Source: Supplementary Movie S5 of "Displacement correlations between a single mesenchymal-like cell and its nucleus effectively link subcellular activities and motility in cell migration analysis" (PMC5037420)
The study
The authors film single cultured mesenchymal-like cells (fibroblast and cancer cell lines), track the centroids of each cell and of its nucleus from frame to frame, and test whether comparing the two displacements can describe what the cell is doing as it migrates.

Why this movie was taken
It is the long recording of one cell, next to one-hour movies of other cells. A single NIH 3T3 mouse fibroblast expresses red fluorescent protein (RFP), which shows the cell's outline; nuclei are stained live with Hoechst 33342. The display colours are not stated; magenta appears to be RFP and green Hoechst, with overlap looking white, so a green disc alone is probably the nucleus of a cell without visible RFP. Cells are on fibronectin-coated glass; no drug or mutation is mentioned. Widefield fluorescence, 20x objective, one image per minute for 500 min; the clock is printed in the frame. Some file frames are repeated or blended. Single panel, no scale bar.

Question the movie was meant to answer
How do the cell and its nucleus move relative to each other over many hours, and does the way the cell moves or its shape change with time?

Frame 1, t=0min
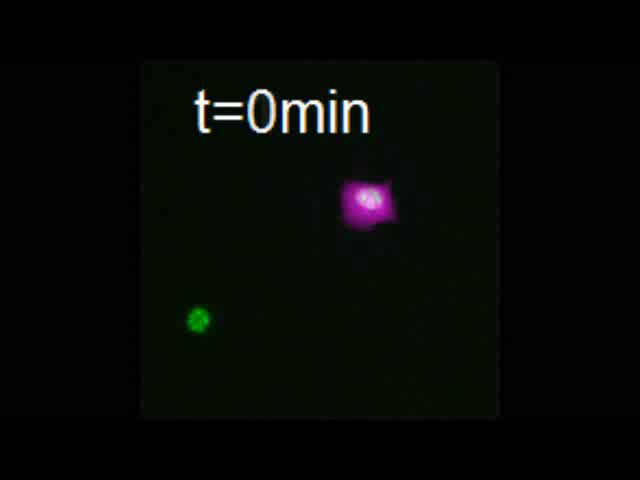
This fibroblast is a mechanically coupled pair, a contractile body adhering to fibronectin and a stiff nucleus suspended inside it. In fibroblasts generally, actin polymerisation pushes out a lamella, integrin adhesions anchor it, and myosin II pulls the rear in. The nucleus is moved by actin cables and microtubule motors linked to its envelope through LINC complexes, so it can lag behind, keep pace with or overtake the cell's centre. Comparing the displacements of RFP-marked cell and Hoechst-marked nucleus over hours therefore tests whether protrusion, retraction and nuclear transport occur together or in separate steps.

At the start the cell is spread but compact, roughly four-sided and little wider than it is long, with no long tail or dominant protrusion. Its drawn-out corners, one of them sharply pointed, are probably adhesion sites with edges under tension between them. The nucleus already sits off-centre, close to one side, leaving more cytoplasm on the opposite side. That asymmetry could be early front–rear polarity, but one frame cannot give a direction, and very thin lamella may be too dim in RFP to see. The brighter Hoechst patches are probably chromocentres, typical of mouse interphase nuclei. Several cell widths away lies a round nucleus, probably of a cell without visible RFP, so the tracked cell has no visible contact with a neighbour.

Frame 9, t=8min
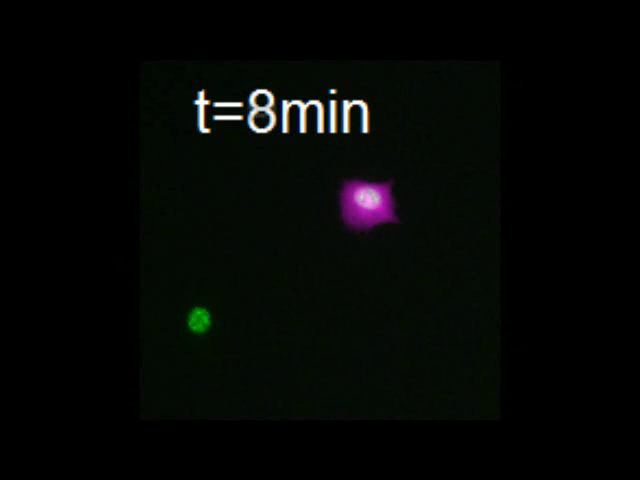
The fibroblast stays anchored over these eight minutes, and its body and nucleus make no clear net movement relative to each other. Its pointed corners hold their places, and the edges between the two sharpest corners and beside them remain curved inward. That shape fits a contractile cortex pulling between fixed adhesions, with myosin II tension and integrin grip roughly balanced, although neither is labelled here. The margin on the cytoplasm-rich side, away from the nucleus, looks slightly fuller and more ragged. This could be weak lamellar protrusion, but the change is close to the limit of what the early, blurrier images can show.

The nucleus remains off-centre, so that asymmetry lasts for at least minutes and is not a momentary fluctuation. It still does not reveal a direction of travel. Fibroblasts commonly migrate by tens of micrometres per hour or less, so such a short pause is unsurprising and does not mean the cell is non-motile.

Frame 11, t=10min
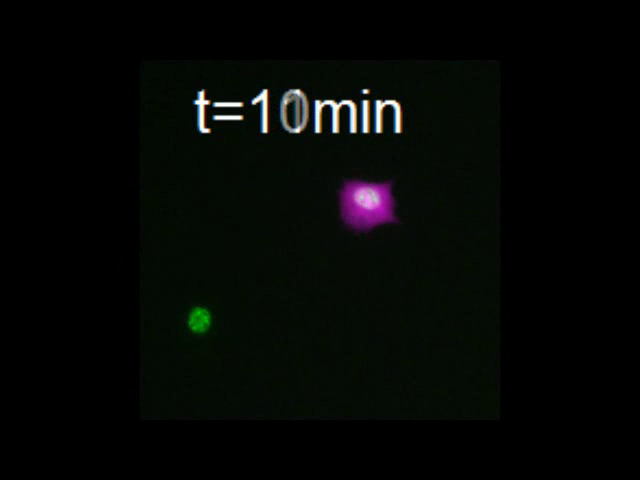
The fibroblast remains anchored, with no clear displacement of its body or nucleus over these two minutes. The pointed corners keep their positions and the edge between the two sharpest ones stays curved inward, so the balance of pull and grip inferred earlier still holds. The margin farthest from the nucleus has not advanced measurably. The possible weak protrusion there therefore gains no support yet, although an edge that extends and withdraws within a minute or so could go unnoticed at this resolution.

The nucleus keeps its off-centre place. The Hoechst-bright patches look slightly rearranged, but the blended frames make that too uncertain to read as nuclear rotation or chromatin movement. A still cell and a still nucleus are what a pause between migration steps would look like, but this interval is too short to tell a pause from very slow movement.

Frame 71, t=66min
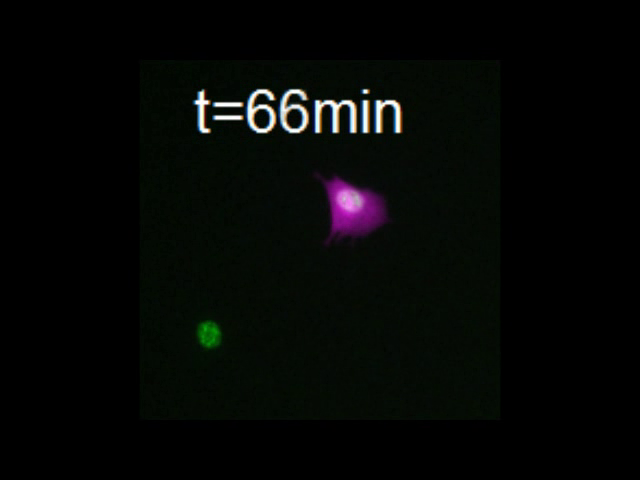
The fibroblast has left its pause and started moving, shifting to one flank of its original off-centre axis. It protrudes first: by about 20 min a thin spike emerges on that flank, and by 29 min two projections frame it. Their tips lie beyond the old outline, so they are outgrowths and not retraction fibres, probably actin-driven and gripping fibronectin. The margin between them advances but stays concave, suggesting tension between two adhesions. On the opposite flank, one corner rounds off from about 38 min, probably through adhesion release, while the sharpest corner holds longer and withdraws clearly only near the end.

The nucleus barely moves at first, then speeds up, covering over half its length and outpacing the main cell margins, so more cytoplasm now lies behind it. Actomyosin pulling from the front or squeezing from the rear could do this. The neighbouring nucleus drifts the other way, ruling out simple stage drift. The nucleus's initial offset therefore did not predict this direction.

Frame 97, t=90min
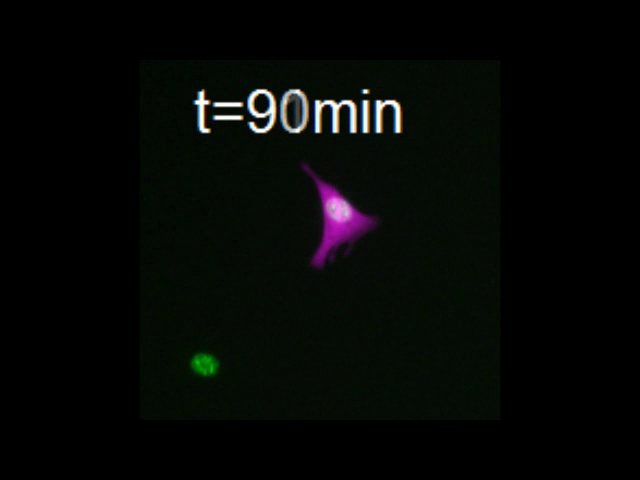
The fibroblast is stretching between two competing protrusions while its broad rear collapses into a tapered tail. Both front projections lengthen along diverging paths. The one farther from the nucleus thickens and develops a blunt end from about 74 min; the other extends too but stays slender. The concave front between them advances less.

The rear stays broad until about 78 min, becomes notched by 81 and is tapered by 86, leaving thin strands beside the thicker projection, probably retraction fibres. The nucleus creeps at first, then speeds up during this collapse, covering about half its length overall and turning partly toward the thicker projection. Body and nucleus now move broadly together. This timing fits rear contraction or adhesion release freeing the nucleus, though forward pulling remains possible.

The neighbour's nucleus jumps over half its length between 86 and 90 min and elongates crosswise, while the tracked cell shows no such jump. Sudden tail release could explain this, but its cell body is invisible.

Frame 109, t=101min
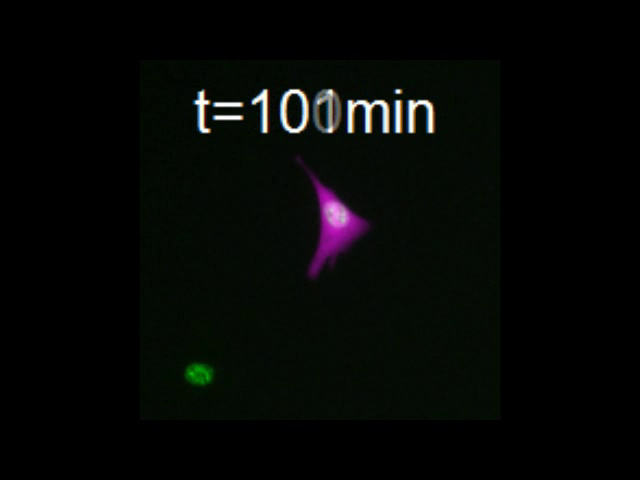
The fibroblast is pulling in its rear while its two projections keep stretching apart, so it elongates across its direction of travel. The tapered tail retracts steadily by about a third of a nuclear length, and the retraction fibres shrink to one short strand. This gradual shortening suggests that rear adhesions are giving way piecemeal under contraction, without a sudden snap. The margin between the tail and the thicker projection becomes fuller and straighter, probably as cytoplasm is displaced toward that projection.

Both tips advance, the thicker one slightly more. The other projection is drawn out thinner and dimmer, fitting a tether held by a gripping tip, so neither has yet won. The concave front creeps forward.

The nucleus shifts only about a fifth of its length, mostly toward the thicker projection, and so moves less than the cell's extremities. The neighbour's nucleus travels the same way about twice as far, but a faint background speck keeps its place, so both cells are probably moving and the field is not drifting.

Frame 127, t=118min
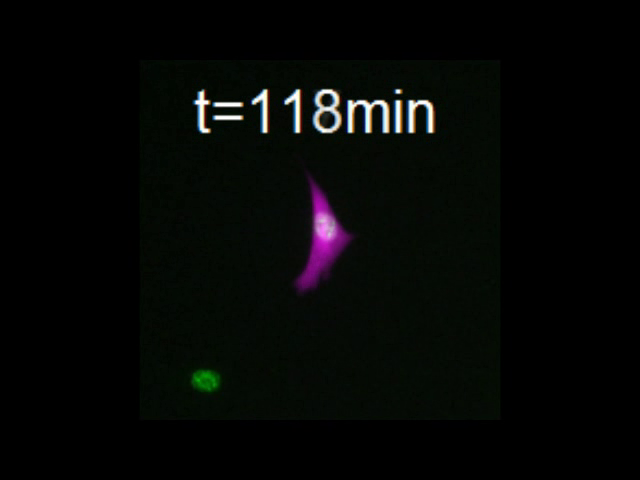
The fibroblast's two-way stretch is tipping toward the thicker projection. Its blunt end advances and, from about 109–112 min, splays into a broader foot, suggesting new lamella and adhesions gripping fibronectin. The slender projection lengthens slightly until about 106–109 min; then its end fades and the bright part shortens toward the body. A faint thread still reaches roughly to its old tip, so the cytoplasm probably drains back before the adhesion lets go, although full tip release cannot be excluded.

The tail narrows to a point and keeps retracting, fastest after about 112 min, while the remaining rear strand shrinks almost into the margin. The nucleus moves about 0.6 of its length toward the concave front and thicker projection, mostly after 109 min. It moves nearly as far as the tail, so tail retraction and nuclear transport now look coupled; contraction from behind and pulling from ahead both fit. The neighbour's nucleus shares only one component of this motion and moves oppositely along the other, so common drift cannot account for it.

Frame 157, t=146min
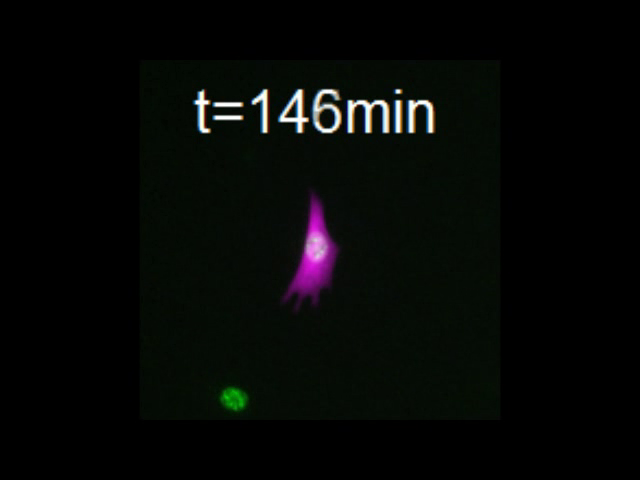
The fibroblast has settled its two-way stretch: the thicker projection is now its front and the slender one its tail, so its long axis lies along its path instead of across it. The faint thread at the slender tip disappears by about 127–132 min and that end then withdraws steadily, fitting gradual adhesion release. The former tail also shortens to a blunt corner beside the nucleus.

The front foot broadens toward the old rear flank and, from about 132–137 min, splits into several fingers. Their tips pass the earlier outline while the margin between them barely advances, so they are outgrowths, probably actin-driven and anchored at their tips. Just before this, at about 129–130 min, a round RFP patch over half a nuclear length wide flares in the foot and vanishes within about two minutes. It contains no Hoechst; a dorsal ruffle is possible, or a passing fluorescent particle.

The nucleus moves about 0.8 of its length toward this front, nearly matching the new tail and the leading tips, so transport now looks coordinated throughout the cell. The neighbour's nucleus shares much of this motion, but a background speck holds still, so shared drift is an unlikely cause.

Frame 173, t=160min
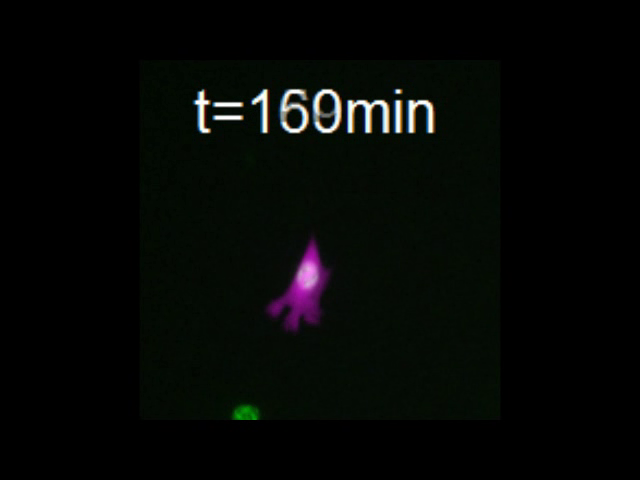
The fibroblast now moves as one polarised unit: its tail recoils, its nucleus runs forward, and its leading fingers mature into broad lobes. Until about 151 min the tail tip and the nucleus creep forward together at roughly 0.03 nuclear lengths per minute. Then, within the same one-minute step, both accelerate: the tail jumps about three quarters of a nuclear length by 154 min and the nucleus about half a length. Both then slow but keep moving faster than before. Overall the tail withdraws about 1.5 nuclear lengths while the leading tips gain roughly 0.7, so the cell shortens.

A faint RFP thread stays behind where the tail tip had been, so the rear probably tore free of a still-gripping adhesion and left membrane and cytoplasm there. Migrating cells in other systems leave integrin-held fragments when retraction fibres break [PMC5674152]. Because tail and nucleus accelerate together at this sampling, release of rear tension could have freed the nucleus; forward pulling or a contraction acting on both is equally possible.

The nucleus advances about one of its lengths. The middle finger clubs by 153 min and the outer one widens by 155, suggesting that lamella spreads from anchored tips, with deep clefts persisting between them.

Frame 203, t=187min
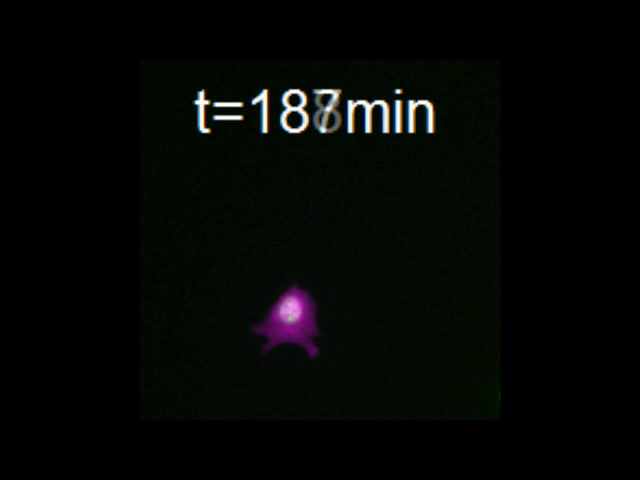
The fibroblast completes its tail retraction and shifts from a rear-driven catch-up to more even travel. Until about 173 min the tail withdraws nearly one nuclear length and the nucleus follows for about 0.7, while the leading tips gain only about 0.3. Afterward tail and nucleus slow and the front advances about as far as they do. This sequence fits contraction spending its stored tension, then renewed protrusion carrying the shortened cell forward. The nucleus remains in the rear half, now close behind a blunt tail.

The old fingers merge as their clefts fill by 169–173 min, consistent with lamella spreading between anchored tips. In the same few minutes, at 170–172 min, an RFP ring over half a nuclear length wide appears between nucleus and front, closes to a disc and vanishes. It may be a circular dorsal ruffle folding the thickened lamella, as occurs spontaneously in some NIH 3T3 cells [PMC4289068]; its great brightness leaves a passing fluorescent particle possible. From about 178 min two projections extend along the front, with a smooth concave edge between them, probably tensed between adhesions.

The fragment left at the old tail position holds nearly still, so this is true travel and not field drift. The neighbour's nucleus leaves the field by 178 min.

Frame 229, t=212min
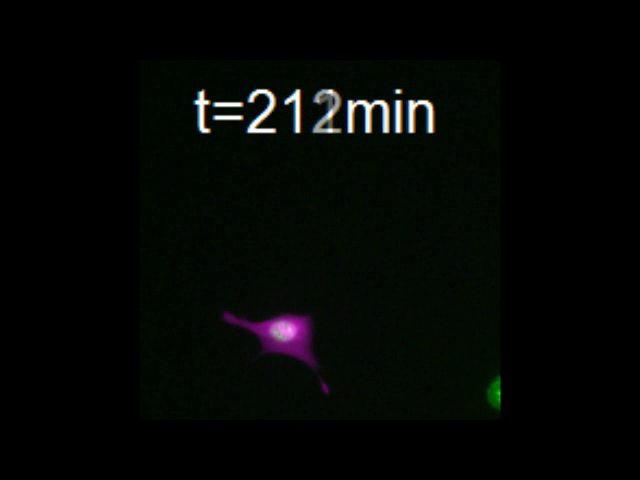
The fibroblast enters a second two-way stretch, but not between the front projections the last note pointed to. Three arms compete: the flank spur and the blunt front projection lengthen steadily by about 1.1 and 1.4 nuclear lengths, while the slender front projection thins as it extends until about 203 min, then fades to a faint thread by 208–212. It has probably lost cytoplasm before full adhesion release, as a losing arm did earlier. The longer front arm ends in a bulb beyond a narrow neck, perhaps an anchored foot poorly supplied with cytoplasm.

The pointed rear retracts about one nuclear length, rounding by 197 min and then flattening, and the nucleus follows for about 0.75 of its length, so rear contraction and nuclear transport stay coupled. The nucleus first rounds up, becoming almost circular at about 201 min, then turns oval across its path by 208–212 min. Because it passes through a circular outline, it is probably being reshaped, relaxing along the old axis and then stretched between the diverging arms, rather than simply turning in place.

A second neighbour's nucleus enters from a different side than the one the first left by, and too far away to be the same cell. The old tail fragment keeps its place, so the tracked nucleus's forward motion is real.

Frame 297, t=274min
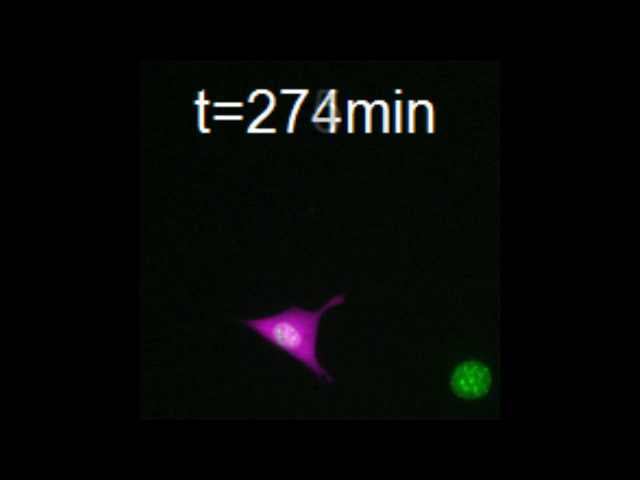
The fibroblast spends this hour in a tug-of-war that reshapes its outline but barely moves its nucleus, and one corner of its former rear becomes an active protrusion. The flank arm lengthens until about 234 min, thins to a terminal bead by 243, then withdraws over one nuclear length. This resembles the earlier losing arms, with cytoplasm draining before the gripping tip fully releases. The slender front projection has disappeared by 234 min, leaving a straight, probably tensed margin. The blunt front arm refills and extends until about 243 min, but shortens by roughly one nuclear length by 265, so calling it the winner was premature.

From the old rear, a new arm appears by 243 min, thins, then thickens and lengthens by 274, probably through renewed actin-driven outgrowth.

The nucleus shifts only about 0.2 of its length and turns obliquely, parallel to the straight margin. Opposing pulls may hold and orient it, though weak nuclear transport is possible. The neighbour's nucleus moves farther, toward this cell.

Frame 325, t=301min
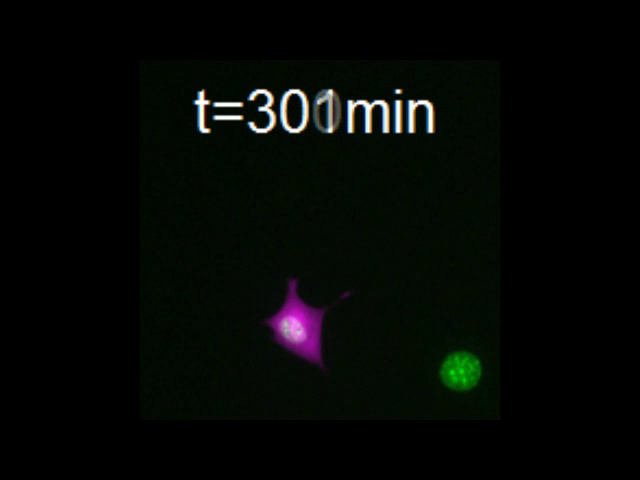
The fibroblast is shifting its activity toward its former rear, which suggests that its polarity is starting to reverse. The arm that grew there extends until about 288 min but thins into a strand with a terminal bead, then shortens slightly. That resembles the earlier losing arms, draining while the tip still grips.

Beside it, on the side opposite the straight margin, another arm begins as a faint spike at about 288 min. It thickens by 293 and reaches nearly one nuclear length by 301, so cytoplasm follows the probably actin-driven outgrowth.

The pointed arm nearest the nucleus is already retracting before that spike appears, and withdraws about 0.75 nuclear lengths in all, faster at the end. The forked arm loses its fork and shortens less. The straight margin bows outward, fitting a loss of tension between them.

The nucleus moves only about a quarter of its length, away from the retracting arm. Rear contraction or pulling from the new side could drive this. The fragment left earlier by the tail does not move this way, so the shift is the cell's own and the neighbour's similar motion along one axis is that cell's migration.

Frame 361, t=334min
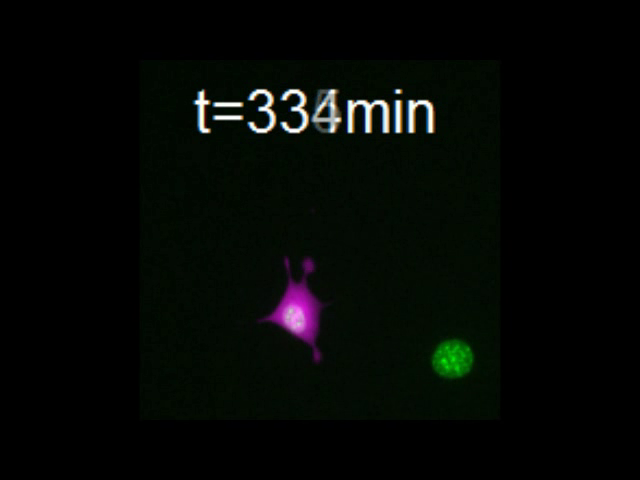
The fibroblast has not yet committed to the reversal suggested earlier; it probes in several directions with short-lived arms while its body creeps slowly toward the former rear. The newest arm lengthens until about 323 min, gaining roughly 1.3 nuclear lengths, then thins and shortens. A second arm beside it appears by 320, shrinks by 328 and returns with a larger bulb by 334. The corner nearest the nucleus extends and partly withdraws within about ten minutes, while the forked arm's old corner rounds and retracts, then sprouts a bulb-tipped projection by 334. The older strand withdraws steadily.

Actin outgrowth probably continues, but weak adhesion or strong contraction may keep these arms from maturing. Because bulbs also form on growing arms, they do not by themselves mark a losing arm, as earlier notes implied.

The nucleus shifts about 0.4 of its length toward the two new arms, and the cell body moves with it as the opposite corner retracts. The old tail fragment stays in place, so this creep is real transport, although it is slow and does not follow the rise and fall of any single arm. The neighbour's nucleus is moving the same way on its own.

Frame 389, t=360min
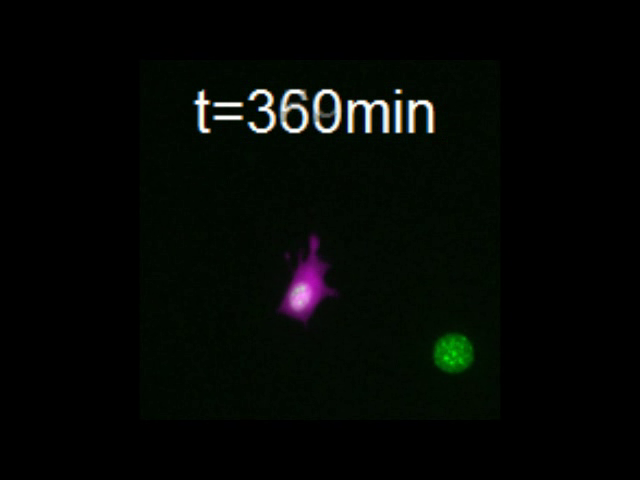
The fibroblast now commits to one of its competing arms, supporting the reversal toward its former rear suspected around 301 min; the failed probing described last was a prelude. The bulb-tipped front arm lengthens by 342 min and largely keeps its reach. By 352 min its narrow neck has filled into a broad extension of the body, probably because its adhesions hold while cytoplasm flows forward. The opposite arm extends until 339 min, collapses by 342 and keeps retracting as a corner. A side arm appears by 342 min, fades to a thread by 352 and is gone by 360.

The nucleus barely moves until about 347 min, then speeds up, covering about 0.75 of its length and turning to align with the new axis. The neighbour's nucleus moves much less, so drift cannot explain this. Since rear collapse and frontal extension both precede nuclear acceleration, pushing and pulling remain possible.

The older front strand leaves an isolated bead, either shed or still tethered by an unseen thread.

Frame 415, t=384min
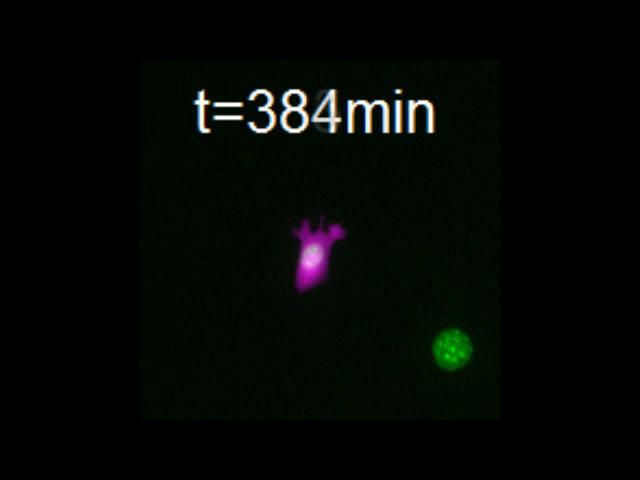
The fibroblast keeps its new direction but loses the arm that led it, so the last note's commitment holds for the cell's axis, not for that protrusion. The leading arm advances about 1.4 nuclear lengths by 376 min while its neck thins to a thread, then shrinks to a faint spike by 384. Two flanking arms, the stronger one emerging by 363 min, end up broader and splayed, probably through renewed actin outgrowth.

Until 376 min the rear retracts and flattens and the side arm thins away, while the nucleus moves forward nearly as far as the rear, about one length. A bulb-tipped arm then briefly pushes backward at 381 min, and nuclear travel slows. By 384 it has withdrawn into a tapered rear and the nucleus has advanced again, leaving more cytoplasm behind it. Forward pulling or contraction behind the nucleus could produce this late shift. The neighbour's nucleus barely moves, excluding drift. The isolated bead disappears by 368 min, perhaps reeled in.

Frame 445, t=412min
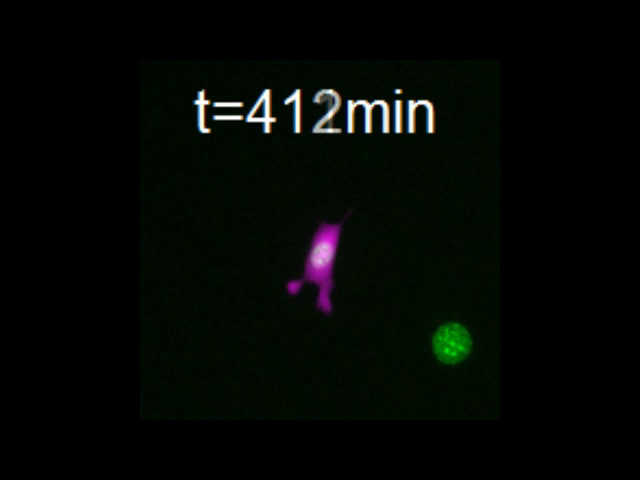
The fibroblast is losing the direction it held, and protrusion is switching between its two ends. At the front, one of the flanking arms that had just splayed is gone by 389 min, while the faint central spike refills, so the spike was probably a drained arm that could still recover. Both remaining arms thin by 393 and swell by 398. The central one lengthens until 407, then collapses by 412, leaving only a thread on its neighbour.

The rear tends to do the reverse: a bulb appears at 393, shrinks to a strand by 398, disappears by 402 and returns by 407, before two rear arms stand out at 412, one over a nuclear length long. The ends may compete for cytoplasm or actin machinery, although two cycles are weak evidence.

The nucleus nearly stalls until about 396 min, then moves forward by about a third of its length by 403, while the front arms are refilling. It then moves back about a quarter of its length as the front collapses and the rear arms grow. The neighbour's nucleus creeps steadily and shows neither the late start nor the reversal, so drift cannot produce them. Pulling by whichever end is protruding fits both shifts, as does contraction at the other end.

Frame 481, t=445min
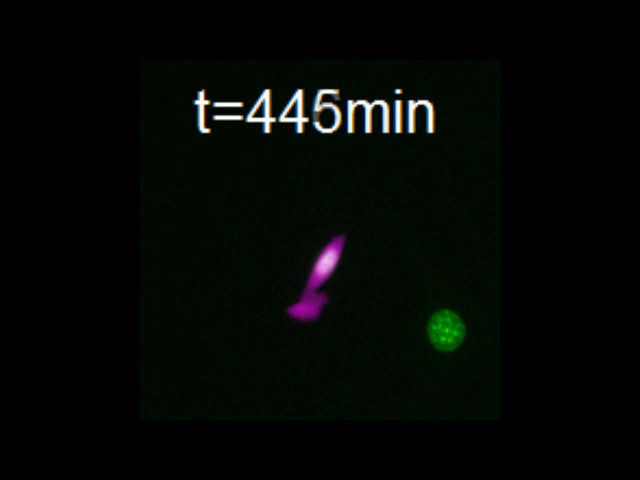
The fibroblast first stretches from both ends at once, then pulls in both and sends out a broad new lobe at the former rear, renewing its reversal. The rear arms thin by 418 min. By 422 a bulb-tipped arm has refilled at the old front while one rear arm has regrown, and at 428 the cell is a long bipolar spindle. This weakens the earlier idea that the two ends simply alternate.

From 428 to 439 min both ends withdraw and the cell loses about 40% of its length, suggesting cell-wide contraction with weak anchorage at either end. By 445 a splayed lobe reaches about one nuclear length beyond the old rear, broader and dimmer than the body, consistent with thin, actin-driven lamella; the opposite tip keeps retracting.

The nucleus shifts about a third of its length, mostly sideways toward the refilling front arm, until 428 and then stalls. After 439 it moves about 0.3 of its length toward the lobe, most of it between 442 and 445 as the lobe expands, and opposite to much of the neighbour's motion. It also narrows along the spindle axis, probably through lateral squeezing or tension. Forward pulling and contraction behind it both fit.

